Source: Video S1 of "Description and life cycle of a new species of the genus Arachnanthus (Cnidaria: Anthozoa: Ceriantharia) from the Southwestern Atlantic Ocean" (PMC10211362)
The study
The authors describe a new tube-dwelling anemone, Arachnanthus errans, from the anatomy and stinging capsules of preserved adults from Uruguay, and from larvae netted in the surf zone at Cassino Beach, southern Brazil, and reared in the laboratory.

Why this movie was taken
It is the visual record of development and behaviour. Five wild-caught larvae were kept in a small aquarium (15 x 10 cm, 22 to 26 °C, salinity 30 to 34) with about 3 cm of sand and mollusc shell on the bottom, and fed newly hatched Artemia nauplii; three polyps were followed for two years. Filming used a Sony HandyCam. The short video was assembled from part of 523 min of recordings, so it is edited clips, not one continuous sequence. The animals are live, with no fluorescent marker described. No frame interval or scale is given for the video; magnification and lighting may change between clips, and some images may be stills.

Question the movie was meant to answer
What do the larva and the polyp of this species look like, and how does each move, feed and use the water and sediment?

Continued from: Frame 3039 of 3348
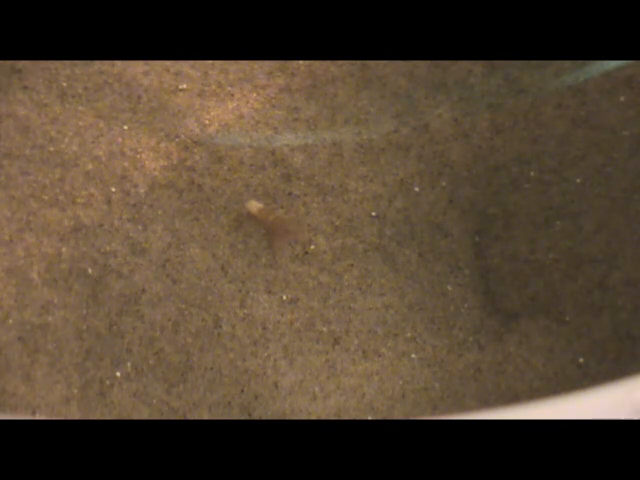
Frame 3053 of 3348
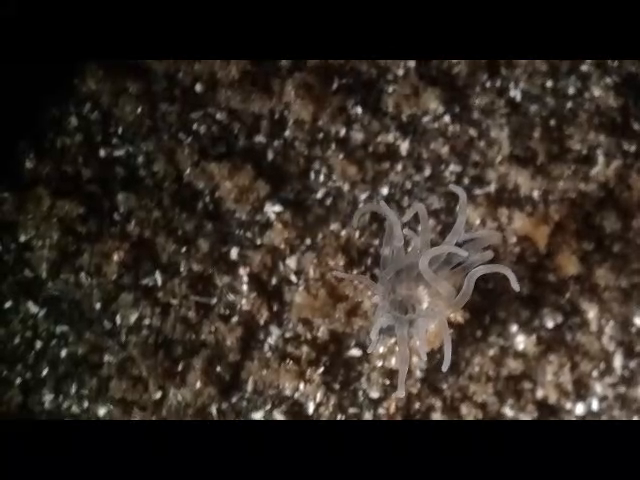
A polyp is now back in the fishing posture, with its crown open just above coarse sand, but this is a new clip and the return from wandering is not shown. The wanderer hardly moves before the cut, so I cannot say whether it dug in again or whether this is the same animal.

Roughly a dozen slender, translucent marginal tentacles spread around the oral region. Several are hooked or looped at the tip, while others lie low over the grains. Gut fluid probably keeps them extended, and slight one-sided contraction of their longitudinal muscle would produce the hooks. They hold their shapes once visible, so there is no strike or feeding yet.

The column is hidden, presumably in the sediment below the crown, which would shelter the body while the tentacles reach prey in the water or near the sand surface. A pale patch with a darker centre may be the oral disc and mouth, but neither labial tentacles nor a tube rim can be made out with confidence.

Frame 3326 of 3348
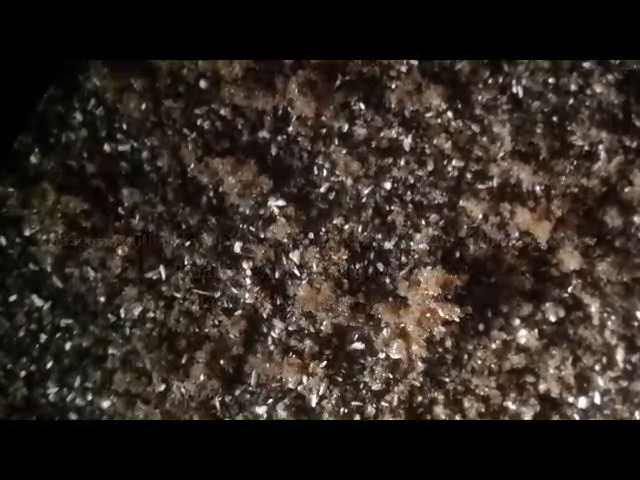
The polyp withdraws completely into the sand, which supports my guess that its column was buried beneath the crown. The broad oral region narrows first as the tentacles lose reach, then the crown gathers into a small tuft of shorter, more opaque tentacles. Finally only a pale remnant is left, and then bare grains. The surrounding sand marks stay in place throughout, so this is neither a cut nor wandering across the surface, although the credits partly hide the last stage.

Longitudinal muscle in the tentacles probably squeezes gut fluid out of their hollow cores, while the strong column muscle pulls the crown down. The tentacles shorten progressively rather than vanishing in one jerk, so this looks slower than a startle withdrawal, although playback speed is unknown. It could be retreat from disturbance or light, or renewed digging. No tube rim or open hole remains visible, so sand may have closed over it. Burial would hide the soft body from predators.

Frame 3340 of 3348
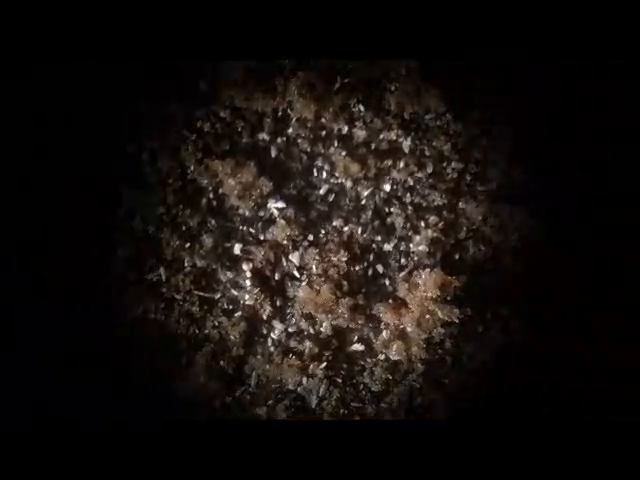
The polyp stays hidden in the sand: no tentacle, oral disc or tube rim reappears, and the grains that remain in view keep their places. With the last traces of the credits gone, bare sediment is still all that can be seen at the withdrawal site, which strengthens my reading that the crown went fully under rather than being masked by text.

The still surface gives no sign of digging just below it. The animal is probably resting with its longitudinal muscles shortened and much of its gut fluid squeezed from the tentacles, although slow movement deeper down would not show. Re-emerging would require those muscles to relax and fluid to refill the hollow tentacles, and this interval is too short to show how long it stays buried. The spreading darkness is a closing transition, so it says nothing about a response to light.

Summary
*Arachnanthus errans* uses one body plan, a fluid-filled column with hollow tentacles, for swimming, fishing and hiding. Muscle probably works against gut fluid throughout, with cilia assisting. Times are frame numbers because the clips are edited and the real intervals unknown.

A still shows the extended polyp (1–99). The transparent cerinula advances mouth first as it folds its marginal tentacles back, then reopens them (to about 355), and later draws in its whole crown (517–541). In later clips its column tapers aborally and captioned mesenteries coil behind the pharynx (to 1023). It holds a nauplius at the mouth without visibly swallowing it (to 1303), travels with its crown spread (to 1450), then bends, squeezes and lengthens its column (to 1855).

After an unseen metamorphosis, slender polyps rest on sand (1861–2035), then fish with open crowns (to 2178). A body touches one marginal tentacle, which snaps to the mouth with a few neighbours (2263–2281). Marginal tentacles then carry prey to the labial ring, and a lump at the mouth disappears (2455–2752). A polyp wanders across sand, looping once (to 3039). Finally, a fishing polyp withdraws until only bare grains remain (3053–3340).

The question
The movie answers this partly. Appearance is clear: a transparent larva with about seven marginal tentacles (519, 1450) and a polyp with a long column, more tentacles and two tentacle rings (1, 2178, 2444). Movement is also well shown: a larval paddling stroke (163–229) and probable ciliary gliding (1450), column bending (1597–1855), polyp wandering (3039) and withdrawal into sediment (3326).

Feeding is nearly complete in the polyp: contact and strike (2263–2281), transport by marginal tentacles and handling by labial tentacles (2485–2641) are visible, but swallowing is not seen directly. In the larva, prey juts from the mouth (1177–1303); that this is regurgitation rests on the caption. Open water serves travel and fishing, and sand serves resting and concealment. Settlement, metamorphosis, first burrowing and tube building are not shown.

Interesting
1. The late larva and the wandering polyp both appear to move aboral end first with tentacles trailing (1855, 3039), whereas the young larva's paddling stroke goes mouth first (163–229). The polyp may retain a late-larval movement programme. Confidence is low to moderate, because the wanderer's mouth is unresolved. Side-view filming of tracked individuals, with particles revealing ciliary flow, would test this.

2. Tentacle responses differ in spread: about four neighbours contract when a body touches one polyp tentacle (2263–2275), several on opposite sides contract after food has reached the mouth (2743–2761), and nearly the whole larval crown contracts when nothing visibly touches it, just after the field has shifted (517–541). Excitation may travel further around the nerve net for mouth stimulation or a jolt than for prey contact. The difference in spread is fairly certain, its cause uncertain. Calibrated touch, vibration and food extract, applied separately to a tentacle and the mouth, with calcium imaging if feasible, would test it.

3. Two dark threads, labelled acontioids by the film's arrow (919–937), reorient near the larva's aboral end while its wall stays almost still (1015), and similar threads keep turning later (1597–1828). In *Arachnanthus* acontioids arise from particular mesenteries [PMC5904562], so they may be bending by themselves or swinging in ciliary currents. Motion is certain; the drive and the attachment are not. High-magnification filming for attachment and ciliary flow, with histology, would distinguish these.

